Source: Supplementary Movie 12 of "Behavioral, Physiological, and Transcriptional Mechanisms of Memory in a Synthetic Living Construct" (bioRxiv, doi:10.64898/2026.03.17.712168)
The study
The authors work with basal Xenobots, roughly spherical, self-propelled bodies that form from ectodermal explants ("animal caps") of Xenopus laevis embryos, without nerves, muscle, scaffolds or genetic editing. Multiciliated cells are spread over their surface. The authors expose day-7 Xenobots to chemical stimuli and test how they respond.

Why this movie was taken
To look directly at the cilia of surface multiciliated cells with and without ATP (250 µM final concentration is stated for the experiments). The Xenobot was incubated in FluoVolt, a membrane-intercalating fluorescent dye used here to label cilia (shown green). Two panels side by side: left "- ATP" (before the stimulus), right "+ ATP" (after it). The text does not say whether both panels show the same cell. Confocal imaging with a resonance scanner, about one frame every 70 ms; the printed clock runs from 0 to 10.35 s in both panels. This rate allows only qualitative viewing, not measurement of beat parameters. Scale bars 5 µm.

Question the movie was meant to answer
How do the cilia of individual cells move before and after ATP, and is there any visible difference between the two?

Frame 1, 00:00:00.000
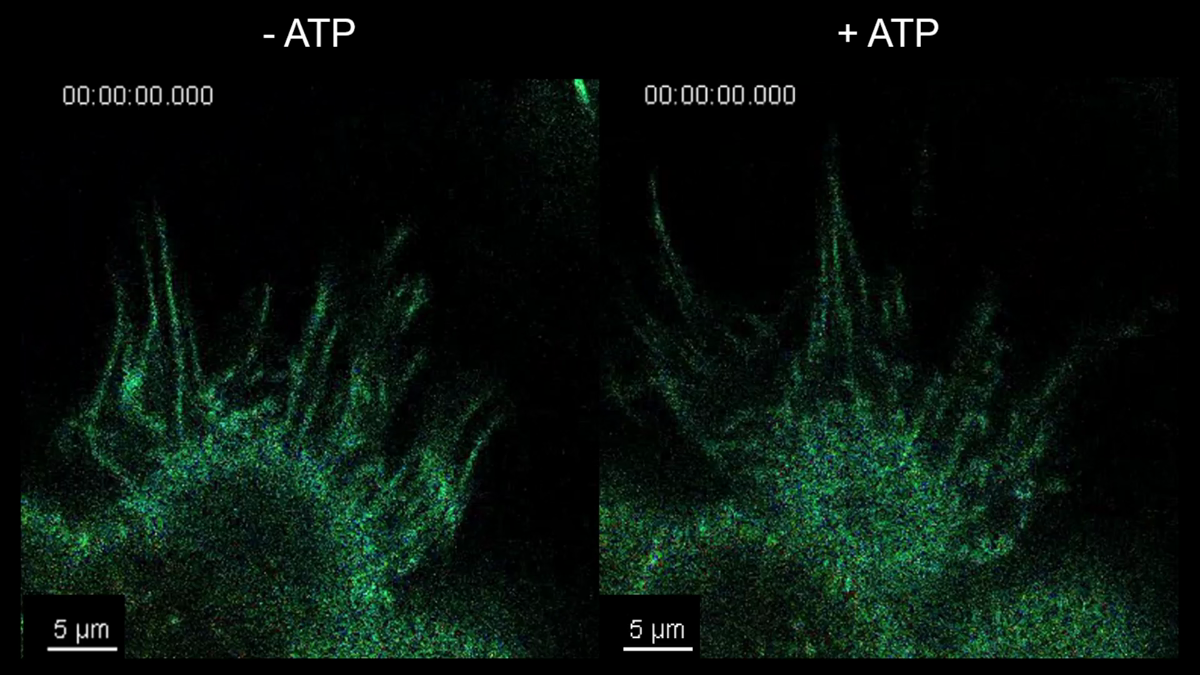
A multiciliated cell in each panel bulges from the Xenobot's surface and carries a tuft of motile cilia, the oars that propel this nerveless, muscle-free body. Each cilium is a membrane-covered microtubule axoneme rooted in a basal body; dynein motors burn intracellular ATP to slide the microtubules and bend it. The ATP added here is outside the cell and is a signal rather than fuel: in other ciliated epithelia it acts on purinergic receptors, raises calcium and often speeds beating. Whether that happens here is what the comparison probes.

FluoVolt marks the membranes, so the left cell shows a labelled apical rim around a dim interior, with cilia up to about 15 µm long fanning outward, some straight and others curved or broken into segments. The + ATP cell also bears long, splayed cilia, including a converging bundle at its crown; its more evenly labelled body probably reflects a focal plane grazing the surface. The cilia are thus present and extended in both conditions, held at varied angles, but a single frame cannot show beating. *Xenopus* skin cilia typically complete a stroke in less than one 70-ms frame, so fragmented cilia may be moving during the scan or leaving the focal plane.

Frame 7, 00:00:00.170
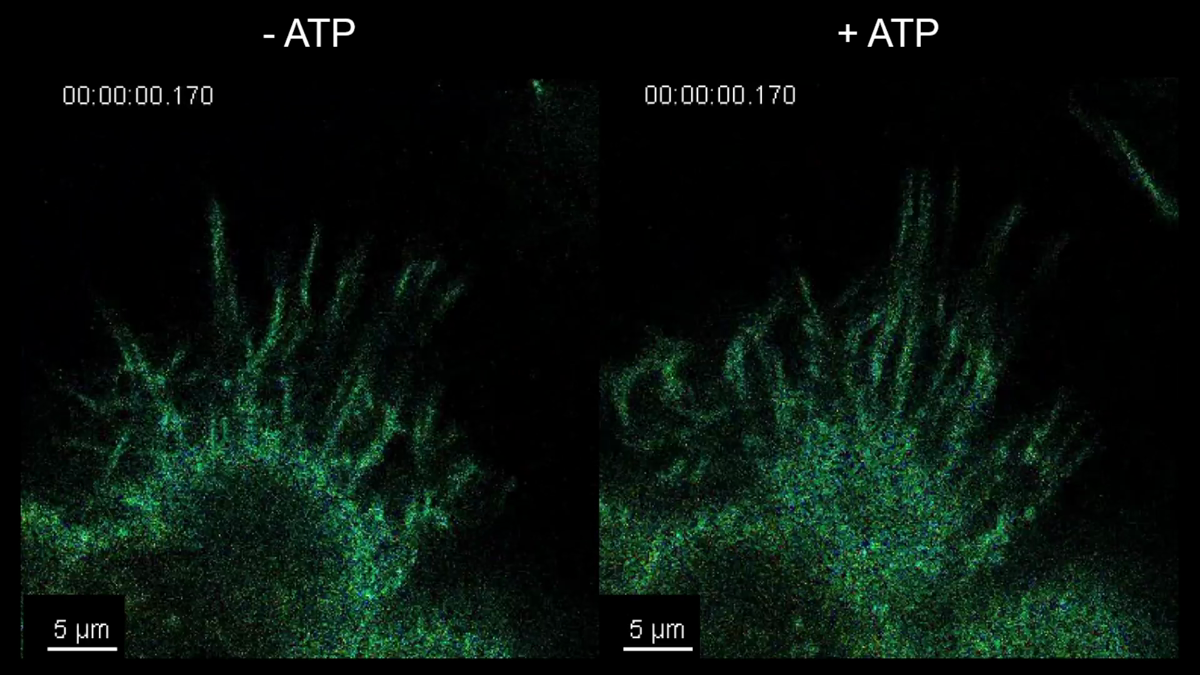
The cilia are actively beating in both conditions. Within 170 ms both tufts are rearranged while the cell bodies beneath them hold still, so the axonemes are bending rather than the Xenobot drifting. In the cell without ATP, the paired straight cilia left of the crown are gone; a single upright cilium and several shorter, tilted segments now occupy the tuft. In the + ATP cell, the converging bundle has given way to nearly parallel cilia leaning the other way, and those on the left flank are now hooked. Straight and hooked shapes together fit cilia at different phases, since a typical beat has an extended power stroke and a curled recovery stroke driven by dynein switching sides of the axoneme.

At the 15–25 Hz common in *Xenopus* skin, this interval would span several beats, so neither path nor speed can be followed, and the change in both panels shows no clear ATP effect. The isolated filament beyond the + ATP cell is possibly a neighbour's cilium.

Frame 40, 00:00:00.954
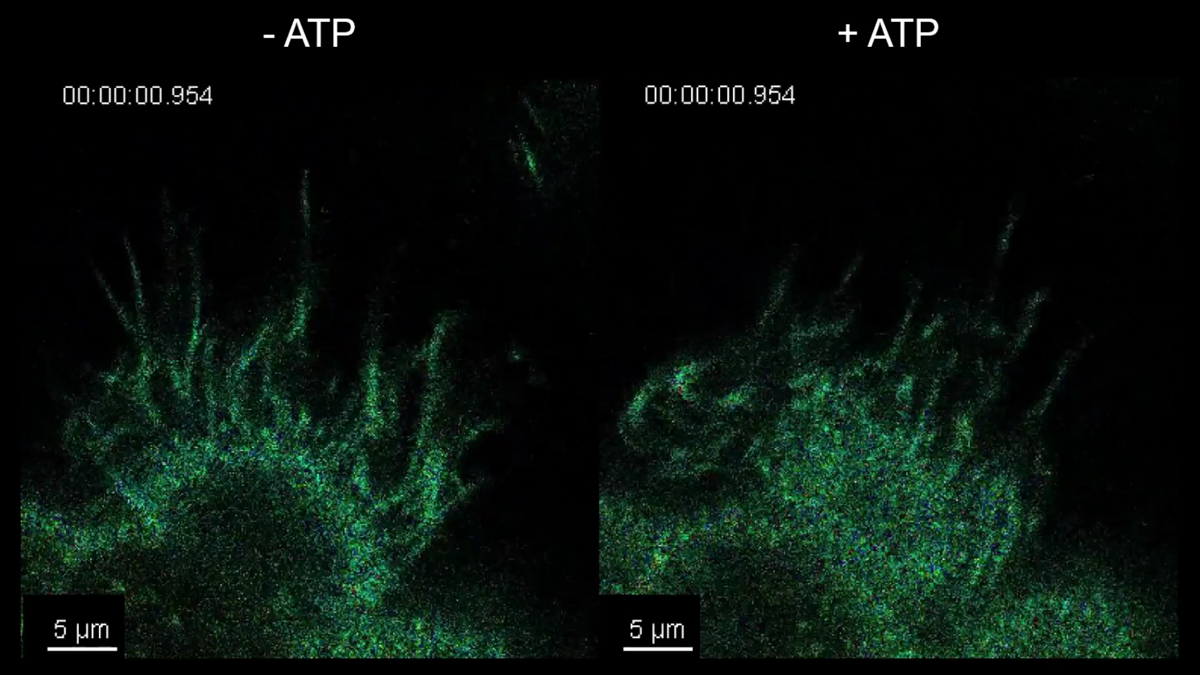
Both cells keep beating without a visible pause, so dynein is still bending the axonemes with and without added ATP. The left-flank cilia of the + ATP cell show this best: hooked at 0.170 s, they fold and rise repeatedly, looping at 0.457 s, standing tall at 0.741 s and curling again at 0.954 s, while the cell body stays put. Several adjacent cilia there curl together, suggesting that neighbours share similar phases, probably through fluid coupling between cilia whose basal bodies are aligned.

The - ATP tuft now carries several upright cilia, whereas the + ATP tuft has mostly short or curled pieces. That is not an ATP effect: long cilia stood over the + ATP cell only about 140 ms earlier, so the contrast reflects beat phase and cilia leaving the thin optical section. Filaments beyond each tuft also come and go, strengthening the idea that a neighbouring ciliated cell is beating too. Any change in beat rate cannot be read directly at this sampling rate.

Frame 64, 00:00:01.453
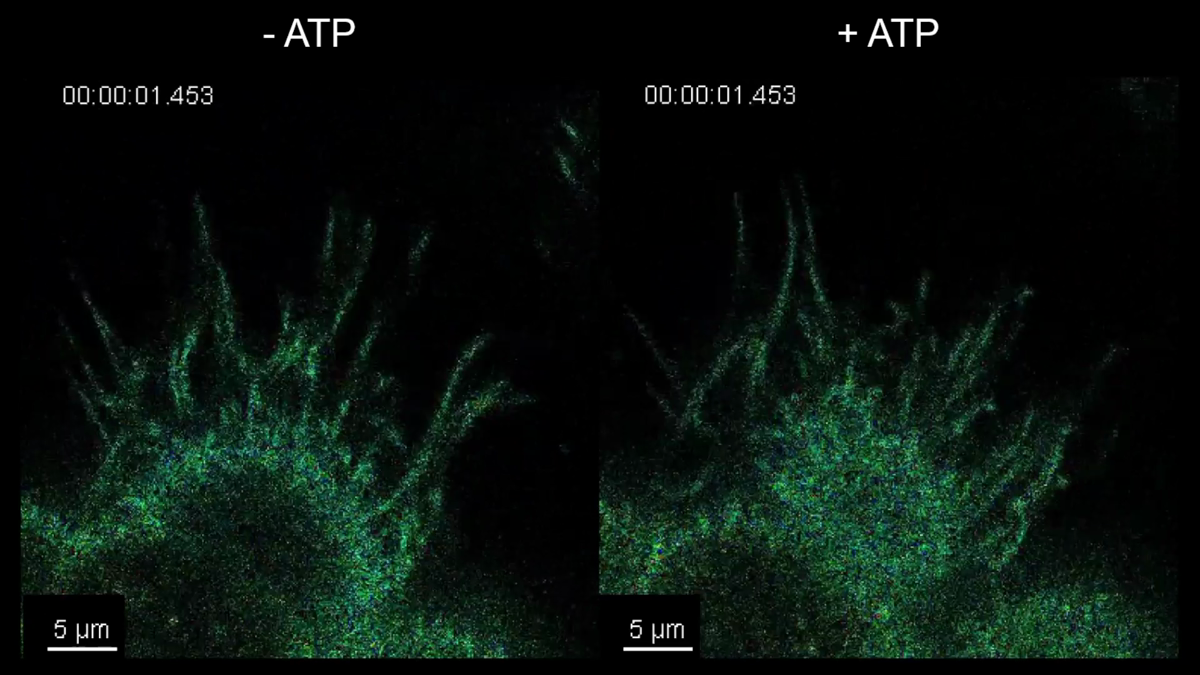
Both cells keep cycling their cilia between bent and extended shapes, and the - ATP cell now shows the same behaviour seen earlier with ATP. Its left-flank cilia curl into hooks around 1.17–1.24 s, then extend outward again by 1.453 s. Curling is therefore not specific to ATP, and probably belongs to the normal recovery stroke. While that flank is curled, cilia over the crown stand upright, so one tuft holds several beat phases at once, as expected if fluid coupling staggers its cilia; a travelling metachronal wave cannot be resolved here.

In the + ATP cell, the left flank that was curled at 0.954 s is raised at 1.026 s, curved or looped again from about 1.10 to 1.24 s, and extended by 1.309 s, so it returns to the same shapes roughly every 0.3 s. That is only an apparent tempo, because sampling near the beat period can make fast beating look slow. Long cilia now rise over both cells, confirming that the shorter + ATP tuft at 0.954 s was transient.

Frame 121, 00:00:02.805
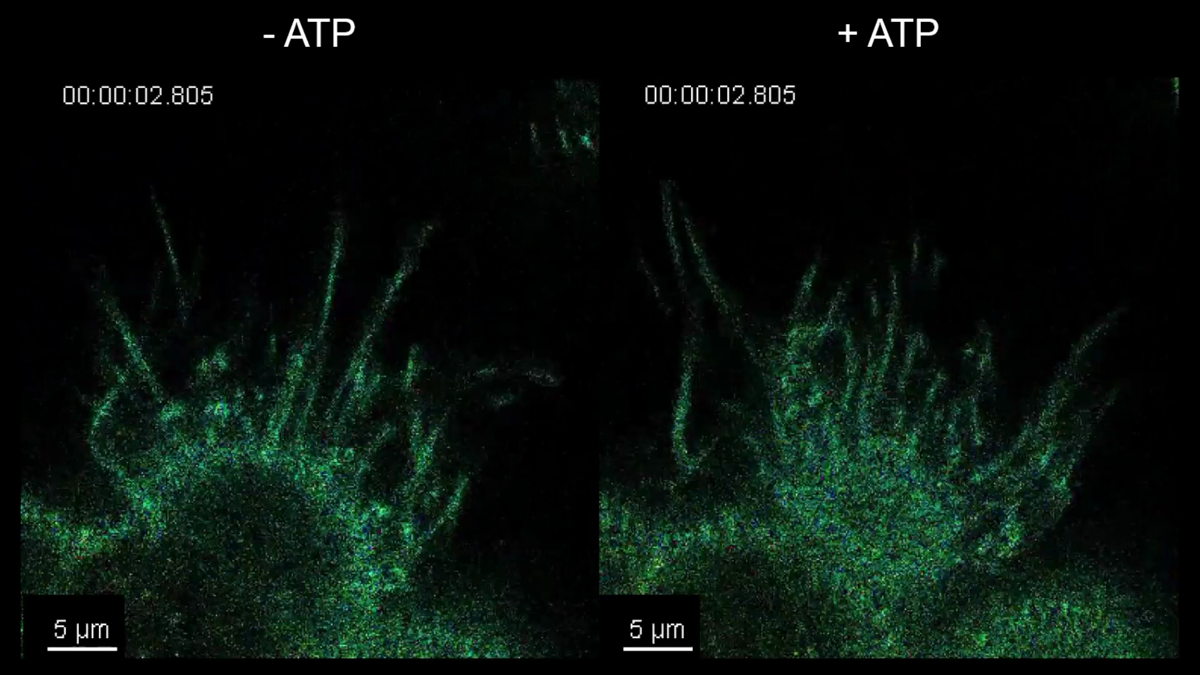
Both cells beat on through this interval without stopping, and neighbouring cilia move through matching shapes. In the - ATP cell, crown cilia stand in a nearly parallel row around 1.6-1.9 s and arch over together at 2.093 s. By 2.805 s part of the crown shows only short pieces and bright spots close to the membrane, while longer cilia beside it stay extended. The spots are probably cilia bent low and crossing the optical section, as in a recovery stroke. That asymmetry matters because viscosity dominates at this scale: a tall power stroke followed by a low, bent return moves water one way, whereas a symmetrical stroke would give no net thrust.

In the + ATP cell, the left flank alternates repeatedly: looped at 1.596 s, raised at 1.738-1.808 s, looped at 1.951 s, raised at 2.021 s, curled in most views from 2.09 to 2.31 s, tall at 2.448 s, looped at 2.592 s and tall again at 2.805 s. Both cells thus still pass through the same shapes, with no visible ATP-specific posture; a true beat frequency cannot be read at this sampling.

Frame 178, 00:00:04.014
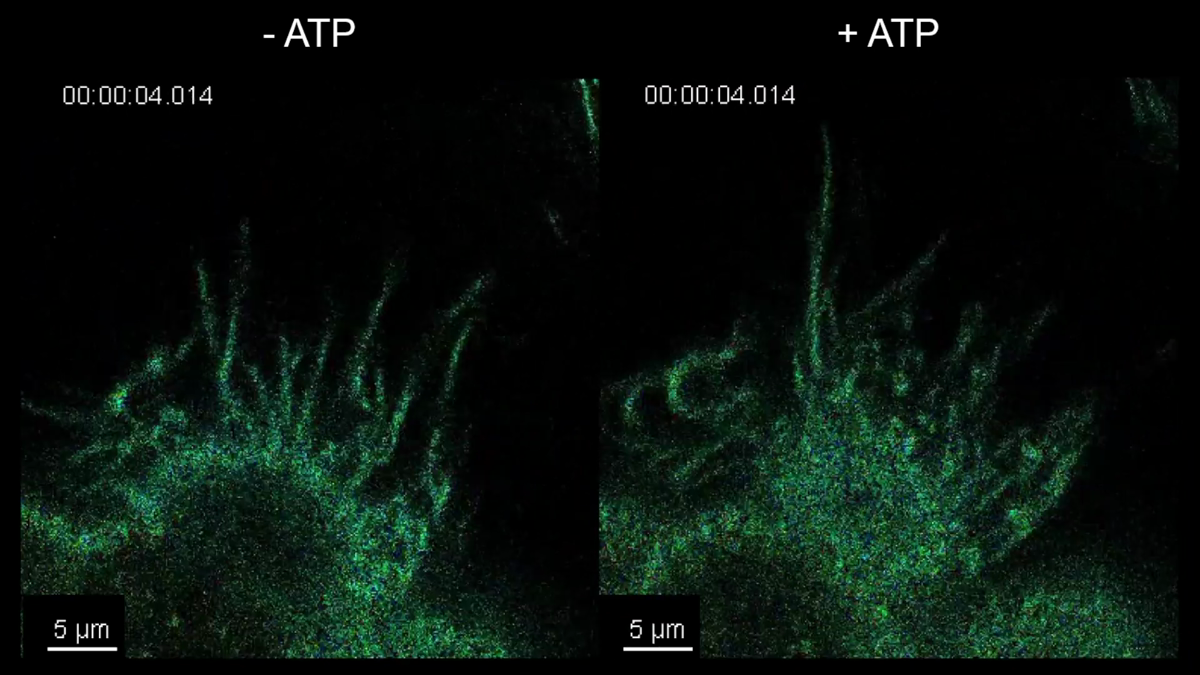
Both cells keep driving their cilia through deep bends and full extension, with no sign of arrest or a posture unique to ATP. The + ATP left flank is looped at 3.302 s, straight and tall at 3.446 s, curled at 3.587 s, carries a straight, raised cilium at 3.873 s, and is hooked again by 4.014 s. There one cilium forms a C only about 4-5 µm across. A half-turn in an axoneme about 0.2 µm thick needs roughly half a micrometre of relative sliding between opposite doublets, so dynein activity must be strongly one-sided along that stretch, and later reverse to straighten it.

The - ATP left flank also loops, around 3.59 s, while its crown, mostly short pieces at 3.232 s, is upright again by 4.014 s. The tall filament over the + ATP cell spans about 18-19 µm, but may be two cilia aligned end to end, so it does not show lengthening.

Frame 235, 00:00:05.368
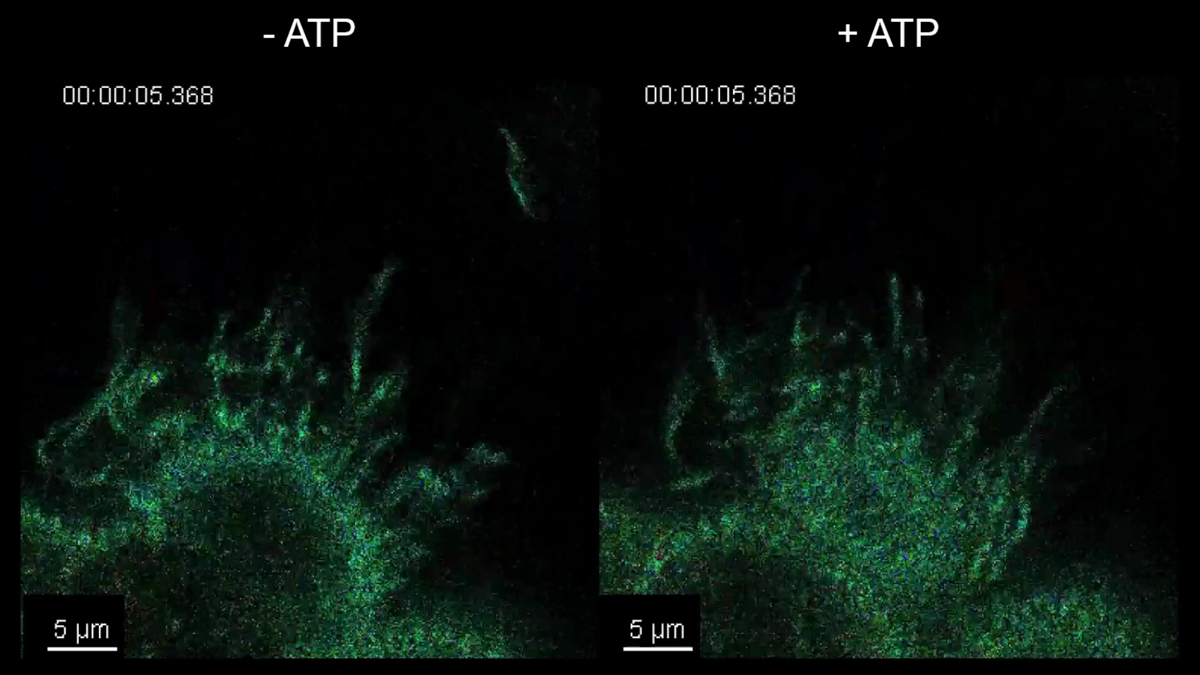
Both cells keep beating, and neighbouring cilia now bend as a group. Over the - ATP crown, shafts stand up in a parallel row at 4.513 s. By about 5.0 s, part of that crown carries a band of short segments lying roughly parallel to the surface, 4-5 µm above the membrane and separated from it by a dim gap. These are probably the bent-over outer parts of several cilia, whose bases lie partly outside the optical section. A similar band crosses the + ATP crown at 4.868 s, so arching together is not specific to ATP. It fits cilia with aligned basal bodies, coupled by the water they move.

The flanks cycle separately from the crown. The + ATP right flank reaches out at 4.656 s, is short at 4.868 s, and is extended again by 5.153 s. That cell's shorter tuft at 5.368 s is therefore most likely another passing phase, not weakening under ATP. Beat frequency remains unresolved.

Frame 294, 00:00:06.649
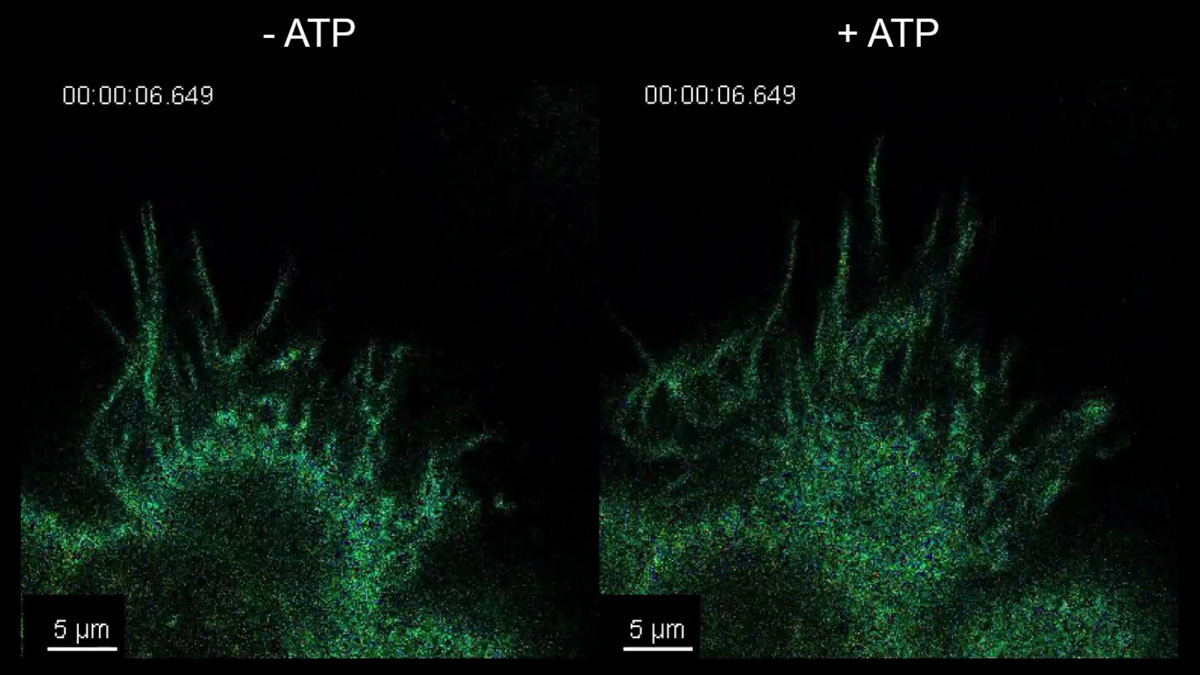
Both cells continue to beat, and the + ATP tuft was not weakening: by 5.580 s long cilia again stand across its crown and left flank. That flank then folds and rises several times, looped at 5.724 s, raised at 5.864 s, looped at 6.079 s, tall at 6.222 s, looped at 6.364 s, raised at 6.434 s and looped again at 6.649 s while crown cilia stay tall. The - ATP cell now shows the reverse pattern, with its left flank raised and short, bent pieces over mid-crown, yet its own left flank was folded near 5.8 s and stayed raised in the views from 5.937 to 6.292 s. The contrast in posture between panels is therefore one of beat phase, although the + ATP flank seems to pass through its phases in quicker succession.

Through all this the cell surfaces barely deform. In other *Xenopus* multiciliated cells, basal bodies are anchored in an apical actin network (PMC9018822), which probably holds the bases here while the shafts push water. Calcium can reverse the stroke in *Paramecium*, but nothing here suggests reversal or arrest, although stroke direction and frequency cannot be followed at this sampling rate.

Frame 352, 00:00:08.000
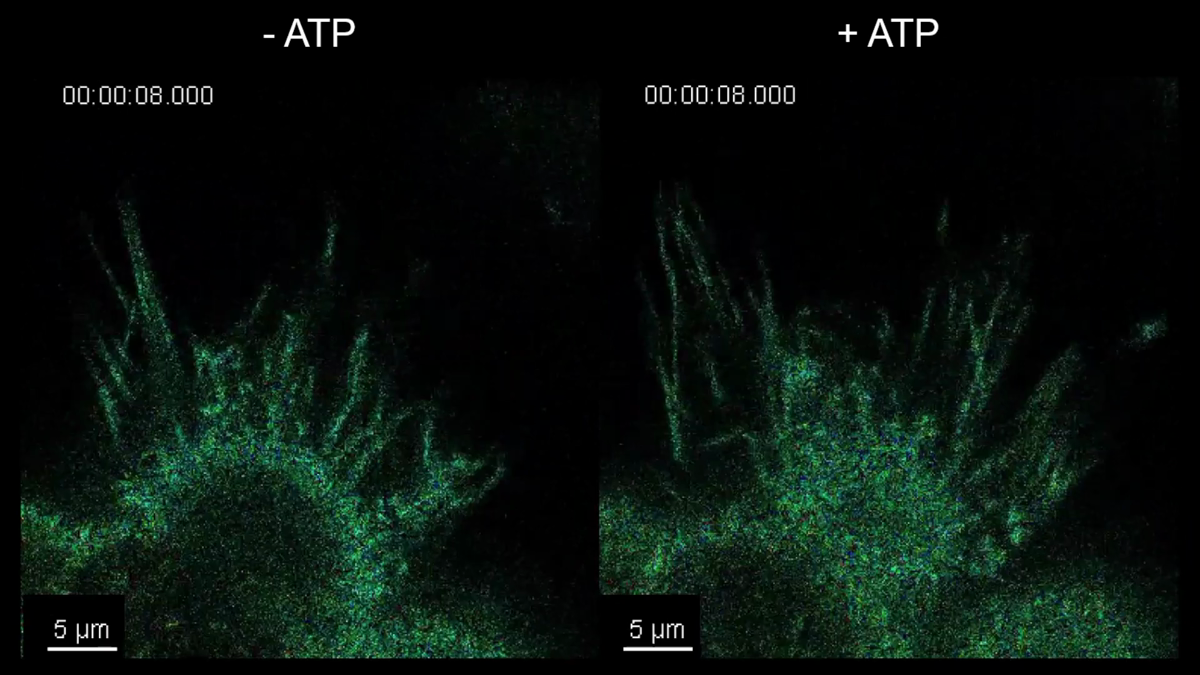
Both cells are still beating at 8.000 s, and each briefly shows several beat stages laid out in order across its surface. At 7.645 s the - ATP cell's left flank and crown are bent over into a band of short segments above the membrane, while a cilium to their right stands extended. The + ATP cell has nearly the same layout: looped left flank, low crown and raised right flank. This fits metachrony, in which neighbouring cilia are slightly out of step, though the wave's direction is unresolved. Because the panels were recorded separately, the match suggests a shared beat pattern, not synchrony between them.

In the next frame, at 7.717 s, tall cilia stand over the - ATP crown and the + ATP left flank is raised. Dynein can therefore take these regions from folded to extended within about one 70-ms frame in either condition. That is only an upper limit, since whole beats may pass unseen, so it cannot show whether ATP changes frequency. The + ATP left flank is tightly looped at 7.930 s and upright at 8.000 s, again without a lasting ATP posture.

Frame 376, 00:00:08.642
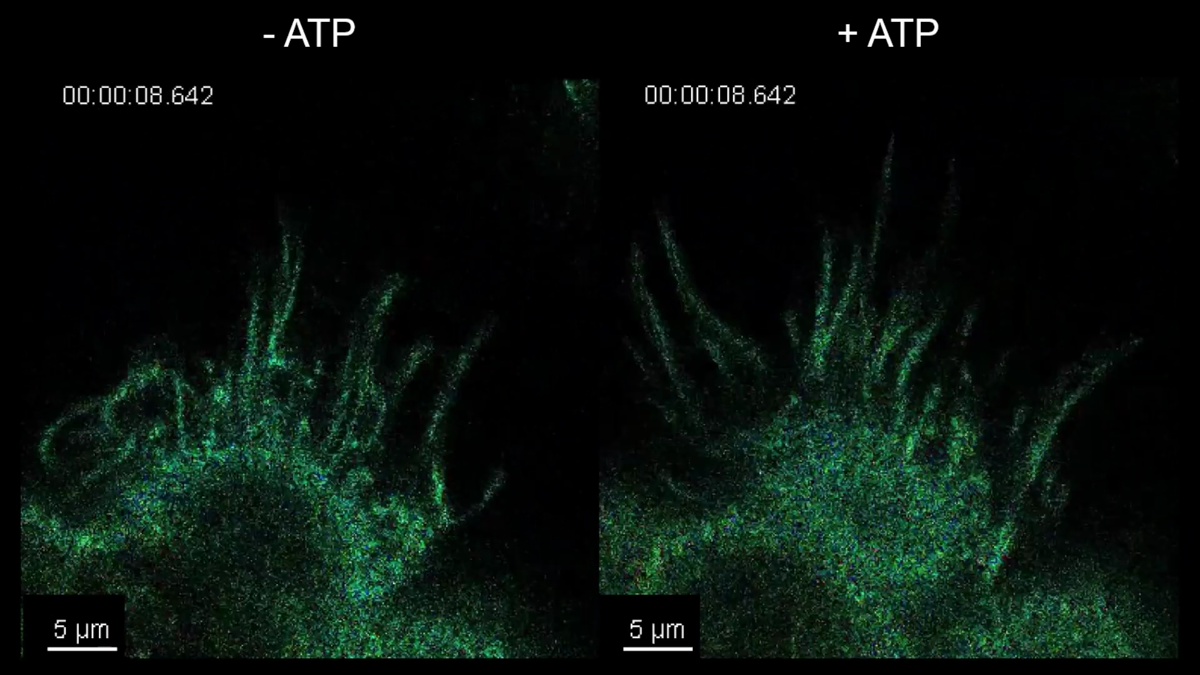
Both cells keep beating, but the left flanks appear to run at different tempos. Without ATP, left-flank cilia stay tall through 8.285 s, fold inward by 8.500 s and form broad loops by 8.642 s. Meanwhile upright shafts rise over mid-crown at 8.357 s and stand further right at 8.500 s, as if a wave crossed the cell. With ATP, the left flank is upright at 8.000 s, curled at 8.285 s, raised at 8.357 s, looped at 8.500 s and upright again at 8.642 s. This gap has built up through the recording: the + ATP flank has folded and risen about every four to five frames, or 0.3 s, whereas the - ATP flank holds one shape for up to half a second and returns to it irregularly, about every 2 s.

The gap does not demonstrate faster beating. Sampling near the beat period turns small frequency differences into large apparent ones and can even reverse a wave's direction. Two flanks beating at one rate and sampled alike should nevertheless show one apparent tempo, so the true rates probably differ, in a direction these frames cannot give. Beyond the - ATP tuft, two straight filaments at 8.500 s further support a neighbouring ciliated cell.

